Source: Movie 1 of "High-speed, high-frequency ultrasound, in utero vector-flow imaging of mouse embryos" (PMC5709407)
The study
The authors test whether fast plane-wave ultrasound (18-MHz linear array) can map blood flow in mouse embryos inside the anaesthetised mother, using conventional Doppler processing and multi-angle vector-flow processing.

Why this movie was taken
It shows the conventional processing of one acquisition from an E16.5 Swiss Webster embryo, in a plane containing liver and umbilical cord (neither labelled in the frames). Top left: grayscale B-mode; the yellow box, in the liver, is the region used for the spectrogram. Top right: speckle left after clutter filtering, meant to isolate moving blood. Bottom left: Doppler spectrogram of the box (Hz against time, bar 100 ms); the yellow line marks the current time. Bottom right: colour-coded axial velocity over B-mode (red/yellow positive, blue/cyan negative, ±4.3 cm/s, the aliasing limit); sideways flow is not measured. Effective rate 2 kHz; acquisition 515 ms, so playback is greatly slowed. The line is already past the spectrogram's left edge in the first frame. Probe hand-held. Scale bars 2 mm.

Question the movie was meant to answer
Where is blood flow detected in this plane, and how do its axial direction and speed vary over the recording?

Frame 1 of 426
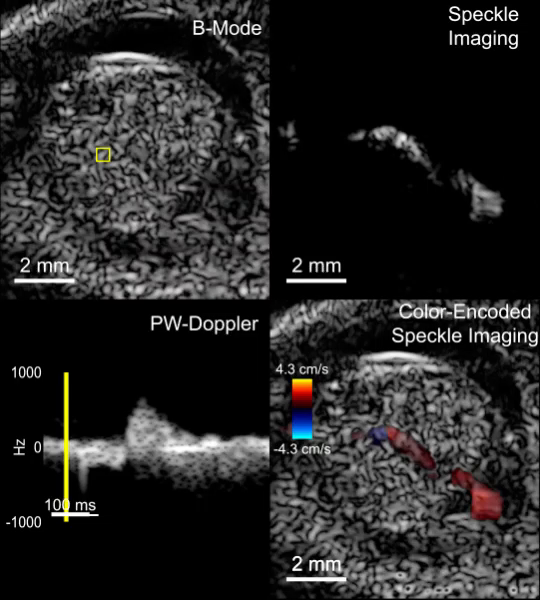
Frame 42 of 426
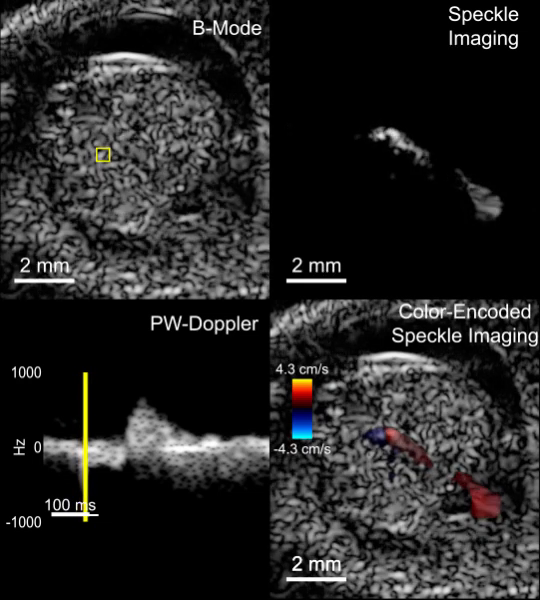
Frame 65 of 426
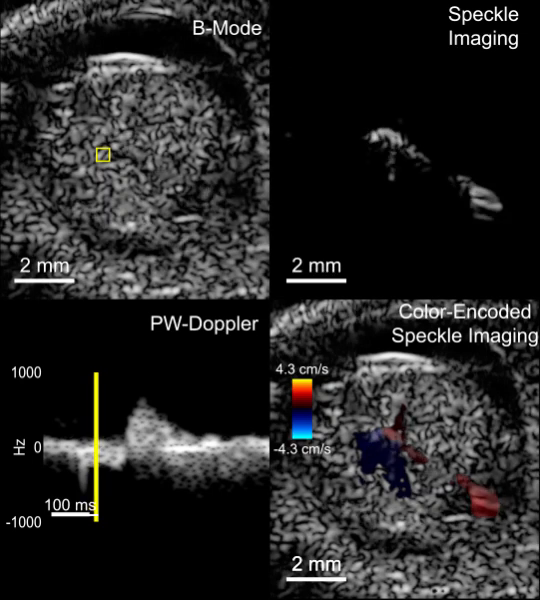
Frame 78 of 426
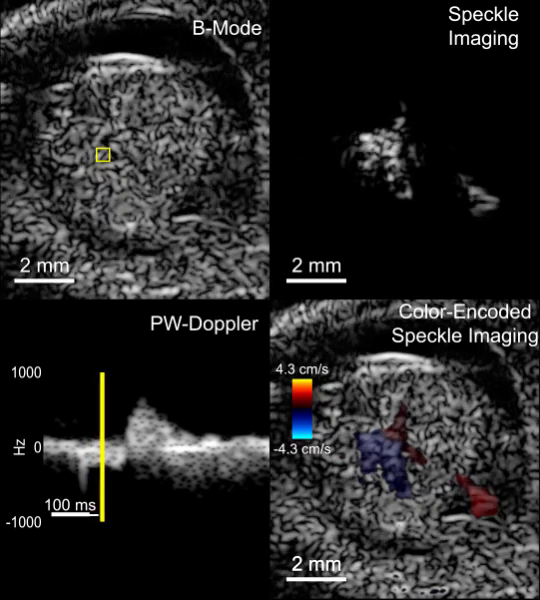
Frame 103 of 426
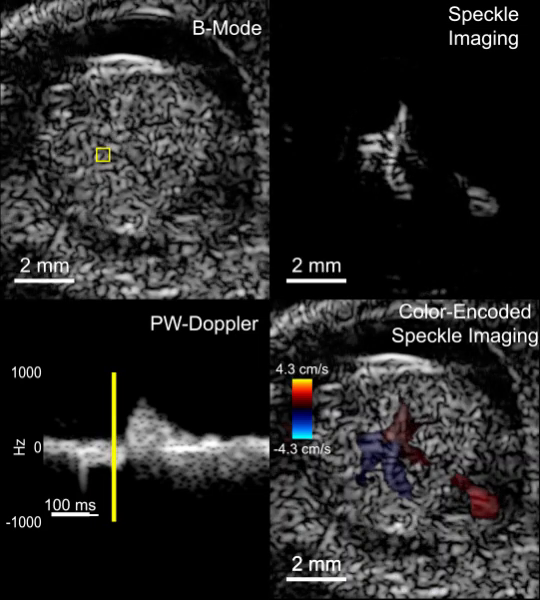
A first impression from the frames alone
The silent gap plus the pulse length implies a cycle near or above 400 ms, slower than the notes' bound. Seen: the streak is absent from frame 1 until about 143, is present until about 405, and does not restart. The notes used only onset-to-end (below about 210 beats per minute). If the pulse repeats with similar duration, one period must include at least the 142 silent frames before onset plus about 262 active frames, roughly 400 ms or more at 1.0-1.1 ms per frame, or about 150 beats per minute or less. The late arch and outer vessel also resemble the opening state, as if a cycle were closing. Inference: marked bradycardia, a dropped or irregular beat, or slice drift that hides part of the pulse.

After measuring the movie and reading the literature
One slow heartbeat fills the whole recording
In one half-second ultrasound recording of one mouse embryo inside its anaesthetised mother, cord and liver blood flow pass through only about one heartbeat lasting roughly 0.42-0.48 s, which the authors' own figure and text already imply; a slow rate is unsurprising under the anaesthetic used, though the cause was not tested.

What cannot be tested comes first. This is one embryo, one acquisition and one interval. No heart trace, longer recording or fixed probe exists here, so neither the regularity of the rhythm nor the cause of its slowness can be tested.

What is seen: the streak between the arch and the outer vessel, the umbilical artery by the authors' own label, is absent at first, comes on once at about frame 142-147, goes off once at about 383-405 and does not restart. At workable thresholds this is one unbroken run, and the filtered speckle agrees. At 1.0 ms per frame, silent plus active time is 388-413 ms. If the next pulse lasts as long, the rate is at most about 145-155 beats per minute.

The paper's Fig. 3c goes further. It prints the whole spectrogram, which the movies crop, and a second sharp negative pulse stands at its right edge, like the one at 93 ms that the authors tentatively call atrial contraction. The spacing is 481-486 ms on the printed scale, or 424 ms if the panel equals the stated 515 ms: 124-142 beats per minute. I could not resolve that scale mismatch, and the pulse is close to the edge.

Against this: the streak fades in two stages, similarity of the B-mode to frame 1 falls to about 0.55, and speckle correlation dips near the fade. Drift could therefore shift the end by tens of milliseconds. It is unlikely to make the onset, which coincides with liver flow reversal and the systolic rise in a stretch of steady speckle. The opening flow state is best matched already at frames 360-368, but it is a plateau and fixes no period. A blocked ventricular beat is unlikely, since no additional atrial-type pulse appears between the two; a sinus pause is not excluded.

None of 3 other movies tests 400 ms. Movie 2 is the same acquisition. Movies 3/4 last 245 ms and the authors call that 'just under one cycle', which, if close, would be a near-normal rate.

The text says this recording 'spans just over one cardiac cycle' of 515 ms, which already implies the rate, without noting that it is slower than the 200-250 it cites. Ketamine/xylazine can cause bradycardia; that it did so here is inference. Fetal rates under isoflurane run from 125 at 12.5 days to 219 at 17.5 days, and diastolic silence in the umbilical artery is common at E15.5.

Verdict: the timing is real and the arithmetic right. Drift is unlikely for the onset, a dropped beat is unsupported, bradycardia is plausible, ordinary and already implied by the paper.

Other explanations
1) Sinus pause or irregular beat rather than a steady slow rate (about 11%). For: 1 interval cannot show regularity. Against: nothing measured; untested.
2) Slice drift or probe motion sets the streak's on/off times (about 5%). For: free-hand probe, B-mode similarity to frame 1 falls to about 0.55, the fade is two-staged and near dips in speckle correlation. Against: onset coincides with liver flow reversal and the spectrogram's positive rise at 186 ms, in a stretch of steady speckle; the flow pattern returns to the opening state. Drift may well shift the END time by tens of ms. A motion-registered decorrelation test was not run.
3) Blocked ventricular beat with the atrium still beating (about 2%). Against: no additional negative pulse between the two in Fig. 3c.
4) Several beats merged into one active block (about 1%). Against: one rise and decline, no second upstroke. A small second bump in coverage near frames 265-300 is not matched by the speed proxy.
5) Aliasing creating false silence (about 1%). Warm pixels inside the streak around frames 180-270 do not explain absence.

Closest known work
Nearest: PMC5709407 (source, opened): same data, states just over one cycle in 515 ms. Left as new: only the arithmetic (124-142 beats/min) and the contrast with the cited 200-250.
PMC3951091 (opened): fetuses under isoflurane, 125 +/- 9.5 at 12.5 days to 219 +/- 8.3 beats/min at 17.5 days; 148 +/- 6.1 at 14.5 days in its cardiac-output table. Same: fetal rate by ultrasound in utero. Differs: inhaled anaesthetic, cohort rather than one recording.
PMC9019529 (opened): E17.5 fetal ECG under ketamine/xylazine plus isoflurane; discusses ketamine/xylazine bradycardia. Table values not readable, so no comparison of rates.
PMC4227466 (opened): review; end-diastolic umbilical artery flow detected in 38% at E15.5 and 94% at E18.5, so diastolic silence at E16.5 is not remarkable.
PMC10390160 (search abstract only): adult mouse under ketamine/xylazine.

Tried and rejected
Looked for a second arterial upstroke (none). Looked for a second negative pulse in the movies' spectrograms (cropped off; values at x>269 are the adjacent panel), then found it in Fig. 3c. Tried to obtain the period by matching the opening colour state to late frames: best match 360-368, but the state is a broad plateau (frame 426 also about 0.9 or more), so no sharp period; taken alone the best-match lag (322-359 frames) is shorter than 400 ms, a reading I reject because the second pulse had not come by then. Filter padding as the reason Fig. 3c measures 584 ms: not provable. Searches for a fetal rate under ketamine/xylazine alone gave no comparable number.

